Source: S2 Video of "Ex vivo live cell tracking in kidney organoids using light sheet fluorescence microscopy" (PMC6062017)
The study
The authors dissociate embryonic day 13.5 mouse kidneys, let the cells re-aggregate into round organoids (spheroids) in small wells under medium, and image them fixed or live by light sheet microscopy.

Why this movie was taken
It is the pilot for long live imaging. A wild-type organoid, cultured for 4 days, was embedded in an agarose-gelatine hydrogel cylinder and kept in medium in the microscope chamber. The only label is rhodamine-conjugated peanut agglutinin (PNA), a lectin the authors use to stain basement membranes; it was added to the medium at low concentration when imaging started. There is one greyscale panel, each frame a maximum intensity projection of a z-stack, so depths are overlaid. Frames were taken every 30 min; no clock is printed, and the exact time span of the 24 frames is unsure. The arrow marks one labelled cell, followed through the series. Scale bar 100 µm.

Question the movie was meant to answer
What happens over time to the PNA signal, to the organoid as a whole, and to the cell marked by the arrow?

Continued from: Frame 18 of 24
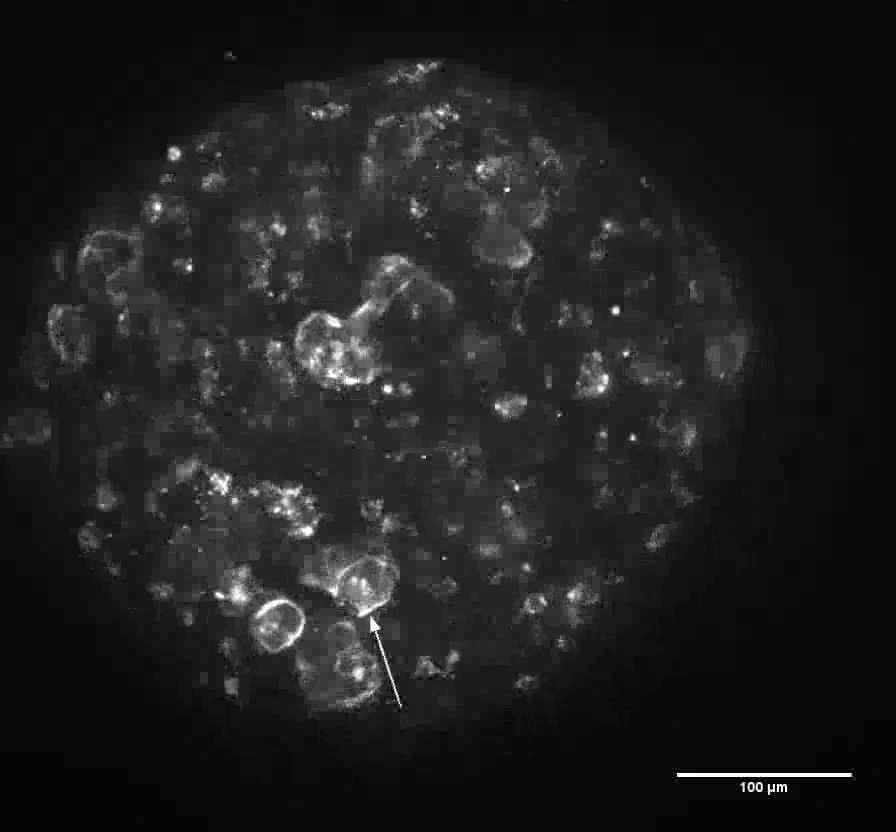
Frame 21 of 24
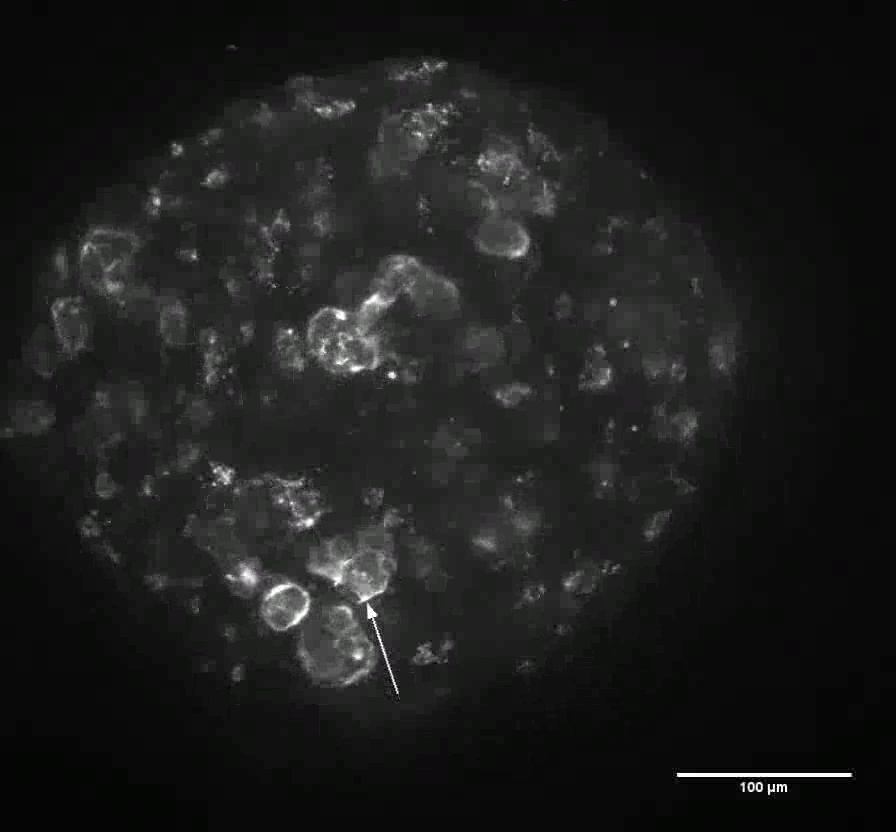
The organoid has entered a largely immobile state: over about 90 minutes most labelled structures keep their identity and neighbours, with none of the earlier bursts of crawling. PNA still outlines the large bodies, while scattered puncta dim further, as does a gel particle, so bleaching is at least part of the cause. More rounded bodies show a faint, diffuse interior. Lectin entering cells through leaky membranes could explain both the filling and the lost motility, although blur could mimic the filling.

The arrowed cell's granules stay inside the sharp outline, which shrinks from about 35 to 29 µm, so it is not continuing to balloon; it neither divides nor resumes its journey. The 30 µm ring beside it holds rounded inner compartments, as a small cluster of cells would. Left of centre, coarse granules give way, mostly in the second half hour, to a mesh around dark spaces about 10 µm wide, favouring a cluster of several cells with PNA at their borders, though vacuoles could look similar.

The lower structures move up about 3–6 µm more than a gel particle while the top barely moves, so slight compaction or rolling is possible. Still outlines alone do not show failing viability, because PNA rings in a companion organoid also hold their places for hours. The loss of crawling by the PNA-bright cells makes declining viability plausible, but PNA cannot prove death.

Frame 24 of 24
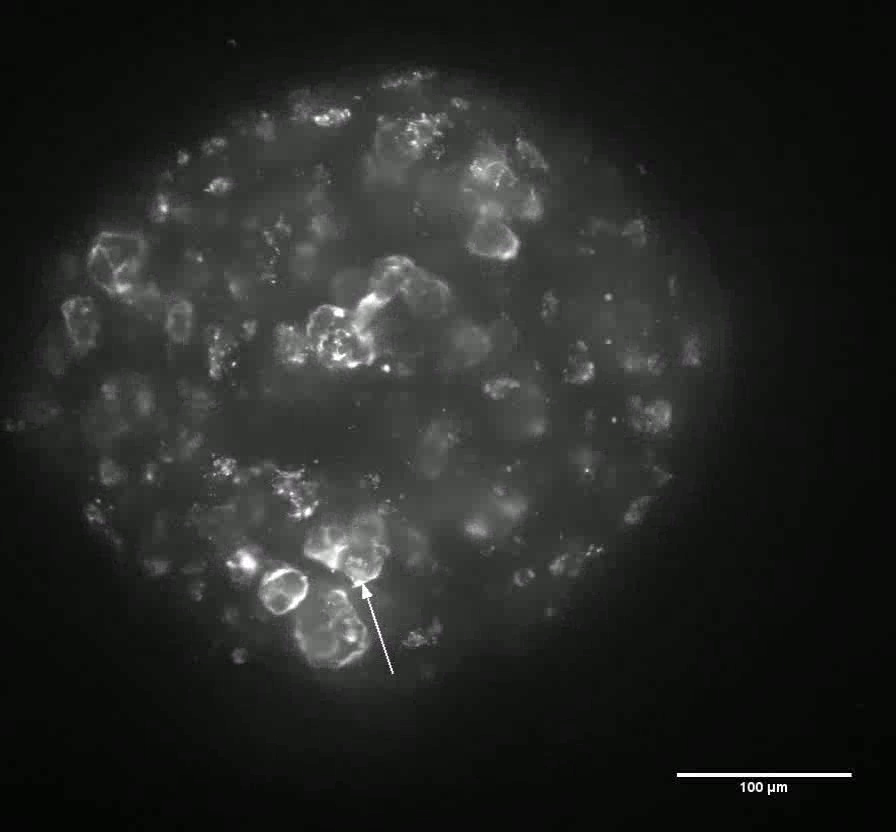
The organoid now appears to contract as a whole. Mostly over the last hour, structures near its margin converge from all sides, about 5–6 µm from the top and upper left, 10–15 µm from the bottom and right, while the central cluster and an outside gel particle barely move. Rolling alone fits this poorly, so the compaction left open earlier is now better supported, at roughly 5% of its diameter. Actomyosin tension or shrinkage of dying tissue could drive it.

Diffuse PNA signal rises between and within cells, most strongly at the end. A gel particle does not brighten, so a change of gain is unlikely. Lectin released from cells or entering leaky ones would fit, but light scattered by more opaque tissue could add to it, since the gel close to the organoid also brightens slightly. Borders inside the central and upper-left bodies sharpen, supporting multicellular clusters, yet no continuous tubule basement membrane appears.

The arrowed cell's granules remain inside their outline and move about 9 µm inward with their neighbours. It stays trackable, without visible division or renewed migration. Failing viability is plausible but unproven.

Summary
This organoid is a reaggregated embryonic kidney in which PNA from the medium binds exposed sugars. At 30 min per frame, the movie spans about 11.5 h, although the exact times are unsure. From 0 to about 5 h, PNA sits mainly in puncta and cell-sized bodies. Several of these bodies crawl in bursts and change shape within half an hour, so they are living cells carrying bound or, more probably, endocytosed lectin. From 5 to 7 h, puncta ring dark, probably nuclear spaces and the arrowed cell slows. Bright puncta thin steadily from about 3 h onward; a particle in the gel dims too, so bleaching or weaker excitation shares in this. Between about 7 and 8.5 h, PNA comes to trace smooth outlines around bodies up to 50 µm across. Small multicellular epithelial structures are the likelier reading, with swollen cells still possible. Crawling has nearly stopped by about 8.5 h. Over the last hour diffuse signal rises and the margin draws inward. The organoid holds together; declining viability is plausible but unproven, and no continuous tubule basement membranes are seen.

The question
The movie answers this partly. PNA changes from puncta and bright bodies (frames 1–15) to outlines (frames 16–24), with diffuse haze at the end (frames 23–24), but the frames cannot separate matrix from surface, internalised or leaked lectin. The organoid stays one rounded aggregate. Its equivalent diameter falls from about 425–440 µm to about 385–420 µm by frame 21, depending on where its dim edge is drawn, with most of the fall in frames 3–5, when it also rolls by about 5°. A separate inward convergence of about 5% follows in frames 21–24. The arrowed cell remodels (frames 1–8), travels 25–30 µm (8–11), then slows (11–15). Afterwards its granules stay nearly fixed in the gel inside a larger outline, until they are drawn inward with their neighbours (16–24). No division is visible. Its identity in the new outline at frame 16 rests on the continuity of its granules and on the arrow.

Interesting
1. A minority of cells concentrate PNA heavily, and some crawl in bursts. They could be macrophages clearing debris or endocytically active stroma; macrophages in intact embryonic kidney do migrate and engulf cells (PMC6374076). I am fairly confident that these cells are alive, but not of their identity. Macrophage reporters, stromal markers, lysosomal dye and endocytosis inhibitors would test this.

2. Smooth outlines appear within half an hour, and crawling dies down soon after. Live rhodamine-PNA is used to outline structures in reaggregated kidneys (PMC4357899), and a companion organoid shows similar rings that last for hours, which favours lectin reaching epithelial borders. Membrane failure could still explain the suddenness and the lost motility. A link between the two changes is possible, with low confidence. A cell-death dye, a nuclear reporter, and lower light or lectin doses could separate damage from imaging, while laminin and E-cadherin staining could identify the outlined bodies.

3. The margin converges late, almost equally in both directions, while central cells and a gel particle barely move. Actomyosin tension or shrinkage of dying tissue could drive this. Inward movement is fairly certain; its cause is unknown. A myosin inhibitor, a viability dye and three-dimensional tracking against beads in the gel would separate these and show any change in depth.

